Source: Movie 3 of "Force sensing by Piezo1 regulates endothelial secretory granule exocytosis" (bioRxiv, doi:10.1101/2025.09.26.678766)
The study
The authors ask whether the force-gated channel Piezo1 affects release of Weibel-Palade bodies (WPBs), the endothelial storage granules that contain von Willebrand factor (VWF), using cultured human endothelial cells and living mice.

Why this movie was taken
It is part of the description of an intravital method for imaging WPBs. It shows a post-capillary venule in the surgically exposed cremaster muscle of an anaesthetised EGFP-Rab27a mouse, with histamine stimulation (30 µM). Green: EGFP-Rab27a, which marks WPBs in endothelial cells and also labels neutrophils. Blue: AF647 anti-PECAM-1 antibody, given to label endothelial junctions. Red: AF555 anti-VWF antibody, given to label secreted VWF. Single merged panel, confocal, 63x water objective, continuous z-stacks at 1 µm spacing. The methods state at least 10 min of imaging per venule; the frame interval and exact length of this file are not given, and no clock or scale bar is visible in the first and last frames. The XML labels the file Movie 3; Movie 4 uses the same labels and stimulus.

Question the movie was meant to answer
How do WPBs and neutrophils behave over time in a living venule, and is secreted VWF seen, and if so where?

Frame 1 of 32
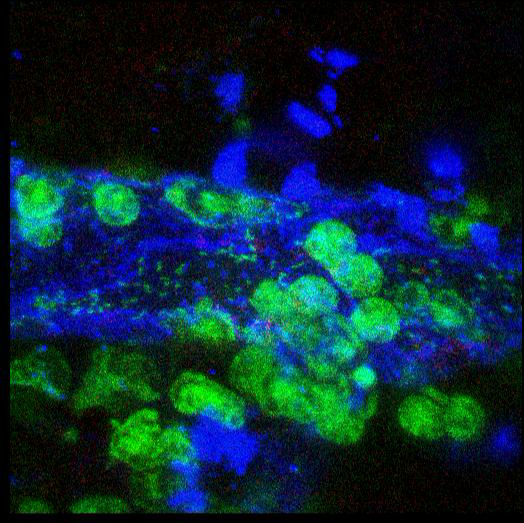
A post-capillary venule is the segment where endothelium recruits leukocytes. Its endothelial cells store VWF and P-selectin in Weibel-Palade bodies (WPBs), which carry Rab27a. In endothelium generally, histamine acts through H1 receptors to raise calcium, driving WPBs to fuse with the plasma membrane; P-selectin then captures neutrophils, while VWF can bind platelets. The movie tests whether these granules, the neutrophils and any secreted VWF can be followed together in a living vessel.

The vessel wall is outlined by anti-PECAM-1, and its endothelial cells carry small EGFP-Rab27a puncta and short rods, the size and shape expected of WPBs, so a granule store is still present. The much larger, rounded Rab27a-positive cells are most likely neutrophils. Some lie along or over the wall, many cluster at one stretch, and others sit beyond the PECAM-1 border, probably already in the tissue. Recruitment is therefore well advanced, perhaps from histamine, perhaps also from surgery, which by itself mobilises P-selectin from WPBs in this muscle (PMC4396399). Intense anti-PECAM-1 bodies outside the vessel may be perivascular cells that have taken up antibody. VWF signal is weak but forms discrete spots clearly above background: beside a bent chain of WPBs, under and between clustered neutrophils, and along the wall beyond the cluster. Some VWF has probably been secreted already and held on the endothelium, though trapped antibody could look similar.

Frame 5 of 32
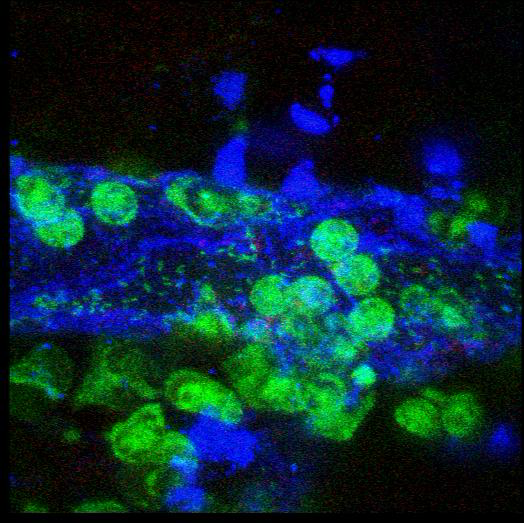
The neutrophils are now the active part of this system, while the endothelial granule store holds steady. At one end of the venule, a neutrophil partly tucked behind its neighbour slides out along the wall by a little under half a cell width. The next rounded cell stays put, as do most of those in the central cluster, which suggests firm adhesion with slow crawling, probably integrin-mediated. A faster cell probably also passes: a broad Rab27a-positive patch at one end of the opposite wall is followed, a frame later, by a dim neutrophil-sized body more than a diameter farther toward the cluster, and then by only a trace. That fits brief rolling past the wall, though a shift in imaged depth could look alike. Where another neutrophil sits as a dome in that wall, a Rab27a-positive peg grows inward across the PECAM-1 border, as a protrusion into the vessel would.

Outside the vessel, Rab27a-positive cells remodel in place: one with ragged protrusions draws into a smoother outline.

The WPB puncta and rods keep the same arrangement, so no wave of exocytosis is evident, though single fusions could be missed. VWF spots recur at the same places with unchanged strength, so they behave as standing deposits rather than fresh release.

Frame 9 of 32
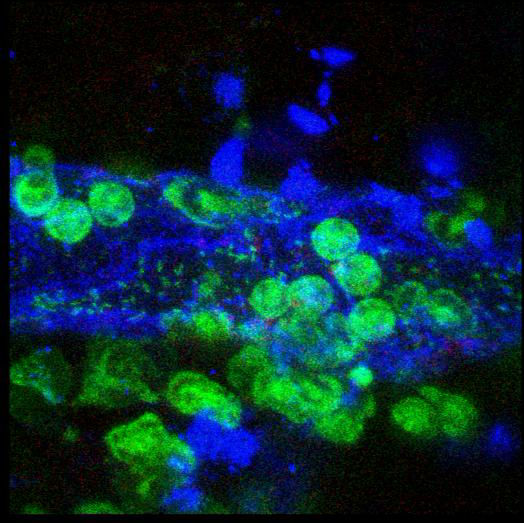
A neutrophil at one end of the venule now appears to be crossing the wall. A small Rab27a-positive bulge emerges just beyond the PECAM-1 border and enlarges into a rounded lobe, while the body behind it, still inside the border, becomes more compact and ring-like. This is what diapedesis would look like: the leading part squeezes through the endothelium and re-expands outside, with actomyosin contraction probably bringing the rest through. A second neutrophil arriving from another depth could look similar, so the lobe must be seen to grow at the body's expense. Its neighbour, the cell that slid out earlier, creeps on until it touches the next rounded neutrophil, while most of the central cluster stays firmly attached.

On the opposite wall, the dome-shaped neutrophil's inward peg lengthens into a dimmer, rounded head. The cell may be probing the vessel interior while its body stays lodged in the wall, or another neutrophil may lie there at a different depth.

Leukocytes outside the vessel keep reshaping, some rounding up or retracting corners. The WPB rods persist in the same pattern, and the VWF spots hold their places and strength, so neutrophil traffic is proceeding here without visible bulk granule release.

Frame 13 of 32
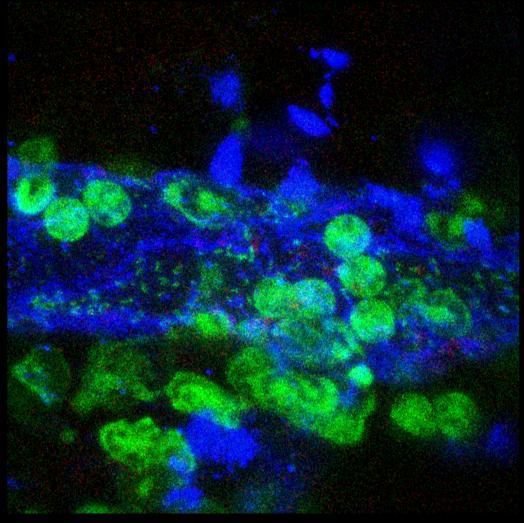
The neutrophil at the end of the venule is behaving more like a cell in diapedesis: over these frames the lobe beyond the PECAM-1 border broadens by more than half while the ring-like body inside narrows slightly, the reciprocal change my last note asked for. The two stay joined by a Rab27a-positive neck across the border. The outer lobe is dimmer, probably because it is spreading or lies at another depth, so transfer from one side to the other is favoured but not proven.

In the central cluster, the uppermost neutrophil crawls along the wall by about a third of its diameter, and the one below shifts less. Most others hold position, so adhesion here still permits slow, individual migration. On the opposite wall, the inward extension of the lodged dome cell is now a dim column reaching nearly one neutrophil diameter into the vessel, and it stops lengthening. Outside the vessel, one leukocyte develops a more lobed outline, and a dim lobe lying over a pair of cells disappears, leaving two clear rounded cells.

The endothelial WPBs keep their pattern, without obvious depletion. VWF stays at the same spots near the wall and cluster without growth, so this is retained signal and no new secretion is seen.

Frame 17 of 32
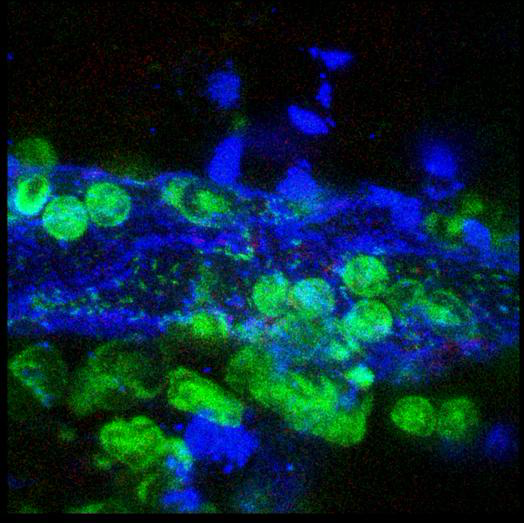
The uppermost neutrophil of the central cluster leaves its attachment site. It barely moves at first, then shifts along the wall by about half a diameter, then by a whole diameter as a dimmer, less round body. By now only a faint Rab27a-positive patch remains, about one and a half diameters farther on, near the edge of the field. The lengthening steps suggest that the slow crawling I described gave way to detachment and rolling or release into flow, probably as integrin bonds turned over faster than they formed. The direction, away from the venule's neutrophil-lined end, probably marks downstream. Movement out of the imaged depth could also dim the cell. Its neighbours remain, so this reflects one cell's adhesion rather than general loosening of the cluster.

At the end of the venule, the crossing seems to pause: the outer lobe stops enlarging and the ring-like body hardly narrows, but the neck joining them persists, as in a cell held midway through the wall. The dome cell's inward extension also persists, now thinner.

The endothelium keeps its WPB pattern, including the bent chain of granules near the centre. VWF stays at its fixed spots, some within a cell diameter of the vacated site, and the departure leaves no new deposit there.

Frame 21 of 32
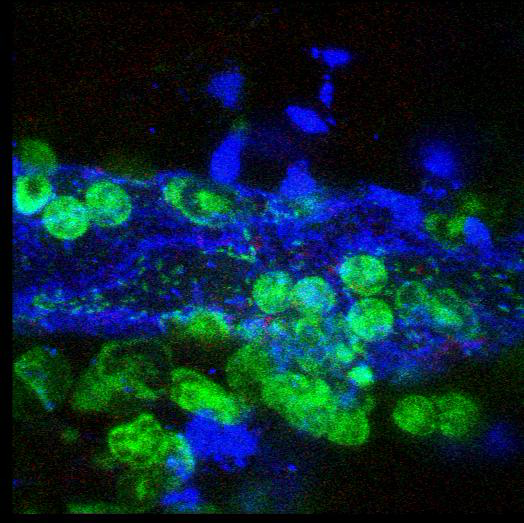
On the wall beside the cluster, the lodged dome-shaped neutrophil withdraws its long inward extension: the dim column collapses toward the wall over two or three frames and is gone, leaving a low dome against the PECAM-1 border. Retraction of a protrusion that found no footing is one reading; a cell drawing its last part out of the vessel, late in diapedesis, is another, and a separate cell leaving the imaged depth cannot be excluded.

In the central cluster, the four rounded cells inside the venule keep their places, so the earlier departure did not start a general release. Just below them, where the cluster meets the wall, a dim Rab27a-positive body with a ring-like rim becomes distinguishable. It may be a neutrophil spreading on or moving through the wall, or one entering the imaged depth.

Outside, leukocytes continue to change shape: a large crowded mass separates more clearly into individual cells, and a dim lobe reappears over the pair I saw resolve earlier.

At the venule's end, the joined ring-like body and outer lobe stay much as they were, so the crossing looks stalled; two overlapping cells remain possible.

WPBs, including the bent chain, persist. The VWF spots hold steady in place and strength, so no new secretion is evident.

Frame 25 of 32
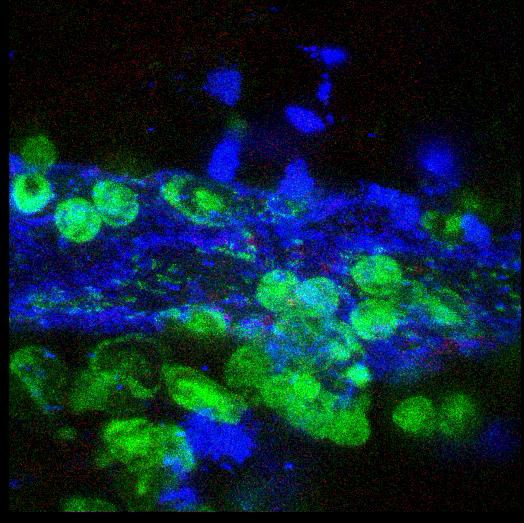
The neutrophils inside the venule are on the move again, slowly and all in the same direction along its axis. The rounded cell touching the ring-like one at the venule's end creeps toward the central cluster by about a quarter of a diameter, opening a gap from the ring-like cell, which stays anchored; the next cell moves half as far. In the cluster, the uppermost cell advances by about a third of a diameter and broadens, while its neighbours shift less. The steady progress fits integrin-dependent crawling, perhaps biased by flow, since it follows the course of the cell that detached. So the settled adhesion I described was a pause.

Below the cluster, the dim Rab27a-positive body widens into a faint disc, favouring a cell spreading against the wall, although a depth change could contribute. At the venule's end, the outer lobe looks rounder but is no smaller, and its neck to the ring-like body persists. A neutrophil stalled partway through the wall therefore remains the likelier reading, though the crossing makes no clear progress.

WPB groups persist, and the VWF spots at the wall and beside the cluster neither build up nor fade: no bulk secretion is evident.

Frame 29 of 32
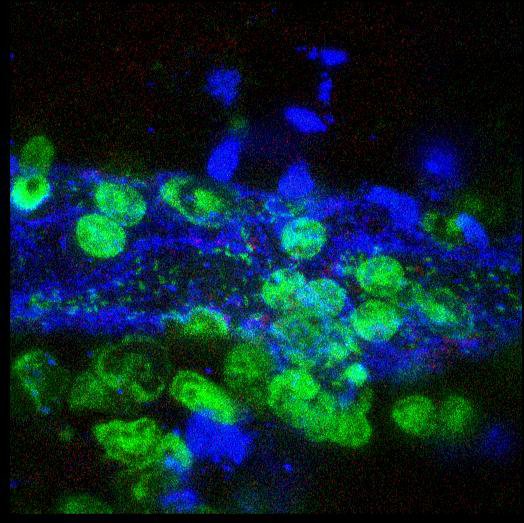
A neutrophil now appears to roll through the venule, far faster than the crawling cells. It first shows as a dim body just behind the rounded cell that had crept from the ring-like one. It next lies ahead of that cell, roughly two to three diameters on, and then beside the central cluster, about three diameters farther. Free-flowing cells would usually cross the field too quickly to follow, so brief selectin bonds probably slow it; P-selectin from WPBs could contribute but is not labelled here. Three separate cells remain possible. Its course matches the earlier crawling and the earlier departure, making this the likely flow direction.

The rounded cell it passed creeps on by about half a diameter and its companion by less, while the ring-like cell and most of the cluster stay anchored. The uppermost cluster cell draws out a pointed end on the side it came from, probably a trailing uropod that lets go more slowly than the front advances. Rolling, crawling and firm adhesion thus seem to coexist. At the venule's end, the outer lobe and its neck to the ring-like cell persist.

The endothelium keeps its WPB groups and bent chain. VWF near that chain and the wall does not build up, and none follows the passing cell, so bulk secretion is still not evident.

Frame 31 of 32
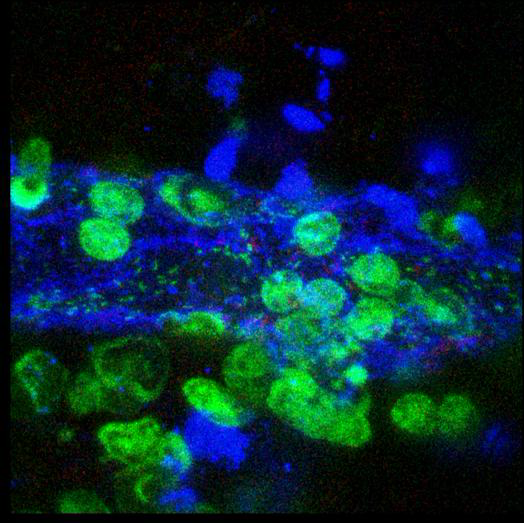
The neutrophil I described as rolling is now being arrested. After covering about three diameters between successive frames to reach the cluster, it moves only about a third of a diameter over this whole interval, in two similar small steps. If it is the same cell, this abrupt slowing fits the switch from brief selectin bonds to integrin adhesion, which in inflamed venules follows chemokine activation. It stays round, so it has not visibly spread and may still be rolling very slowly. Most of the cluster stays anchored, and the crawling cell near the venule's end barely creeps on. There, the lobe outside the wall narrows and lengthens but stays joined to the ring-like body, so that crossing is still incomplete.

Outside, an elongated leukocyte shortens by about a seventh, pulling in the end farther from the cluster, probably rear retraction as it migrates.

The bent chain and other WPB groups persist. The VWF spots and the patchy line along the wall beyond the cluster keep the strength they have had all along, so they look like VWF held locally on the endothelium rather than new release. They form no clear string, and none specifically marks the arresting neutrophil.

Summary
Post-capillary venules recruit leukocytes: in endothelium generally, histamine triggers WPB exocytosis, exposing P-selectin for neutrophil capture and releasing VWF. Times are frame numbers because the interval is unknown; the sister Movie 4's clock advances about 20 s per frame, and if that applies here the movie spans about 10 min.

Recruitment was already advanced at frame 1, with neutrophils clustered at one stretch of the venule and probable leukocytes outside the PECAM-1 border. Most cluster cells stayed attached, while others crawled. A cell probably passed along one wall in frames 2–4. The uppermost cluster cell detached between frames 13 and 17, in lengthening steps. By frame 25, cells near the venule's end were creeping toward the cluster, and by frame 29 another had apparently rolled to it, then slowed sharply by frame 31. This is consistent with selectin rolling giving way to integrin adhesion, although neither was labelled. At the venule's end, a lobe emerged through the wall from frame 6–7, grew until about frame 13, and then stayed joined to the body inside: probably a diapedesis that stalled or was not finished, although overlapping cells are not excluded. A dome-shaped neutrophil lodged in the opposite wall extended a dim process into the vessel (frames 1–16) and lost it by frame 20. WPB groups and VWF deposits stayed in place throughout.

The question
Largely answered for WPBs and neutrophils, partly for VWF. WPBs can be followed as groups and often singly: rods and puncta, including the bent chain, keep their places and numbers from frame 1 to 31, with only small shifts and no bulk depletion, though individual fusions cannot be excluded. Such immobility fits granules tethered to actin, as Rab27a–MyRIP does in cultured endothelium (PMC4760305), but actin is not labelled here. Neutrophils show firm adhesion, crawling, departure, probable rolling then slowing, and a probable partial wall crossing.

Anti-VWF signal is weak but real: discrete spots lie beside the bent chain, under and between clustered neutrophils, and along the wall beyond the cluster, several on PECAM-1-rich lines. All are present at frame 1 and none grows or fades clearly. They are best read as VWF secreted earlier and retained on the endothelium; no release event or string is seen. Without an unstimulated baseline, histamine dependence is untested, and surgery alone mobilises WPB P-selectin in this preparation (PMC4396399).

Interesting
1. The late-arriving neutrophil slows within a cell diameter of the site vacated by frame 17, a stretch that carries standing VWF spots. It may be a local adhesive hotspot, or the cells already attached may obstruct or capture newcomers. Confidence: moderate that the positions match, low on cause. Test by mapping arrests over longer movies with P-selectin, ICAM-1 and VWF labelling, with and without blocking antibodies.

2. Probable extravasated leukocytes lie mostly on one side of the venule, beside the cluster, suggesting a preferred exit region. In TNF-inflamed cremaster, neutrophils leave through hotspots, often beside perivascular mast cells (PMC9672103). Confidence: moderate for the asymmetry in this field, low that it reflects exit, since tissue depth or surgical injury could bias it. Test with full-depth reconstruction, basement-membrane and mast-cell labelling and tracking of crossings.

3. One large, dim, thin-rimmed Rab27a-positive cell outside the venule becomes rounder by frame 31 and is wider than the neutrophils. It could be a resident macrophage or mast cell, a spread neutrophil, or overlapping cells. Confidence: low. Test with Ly6G, macrophage and mast-cell markers.

4. The lodged dome cell's process grows and then collapses within a few frames. It could be a probing protrusion or the last luminal part of a crossing cell. Confidence: moderate that it is one cell, low on which. Test with depth-resolved tracking.

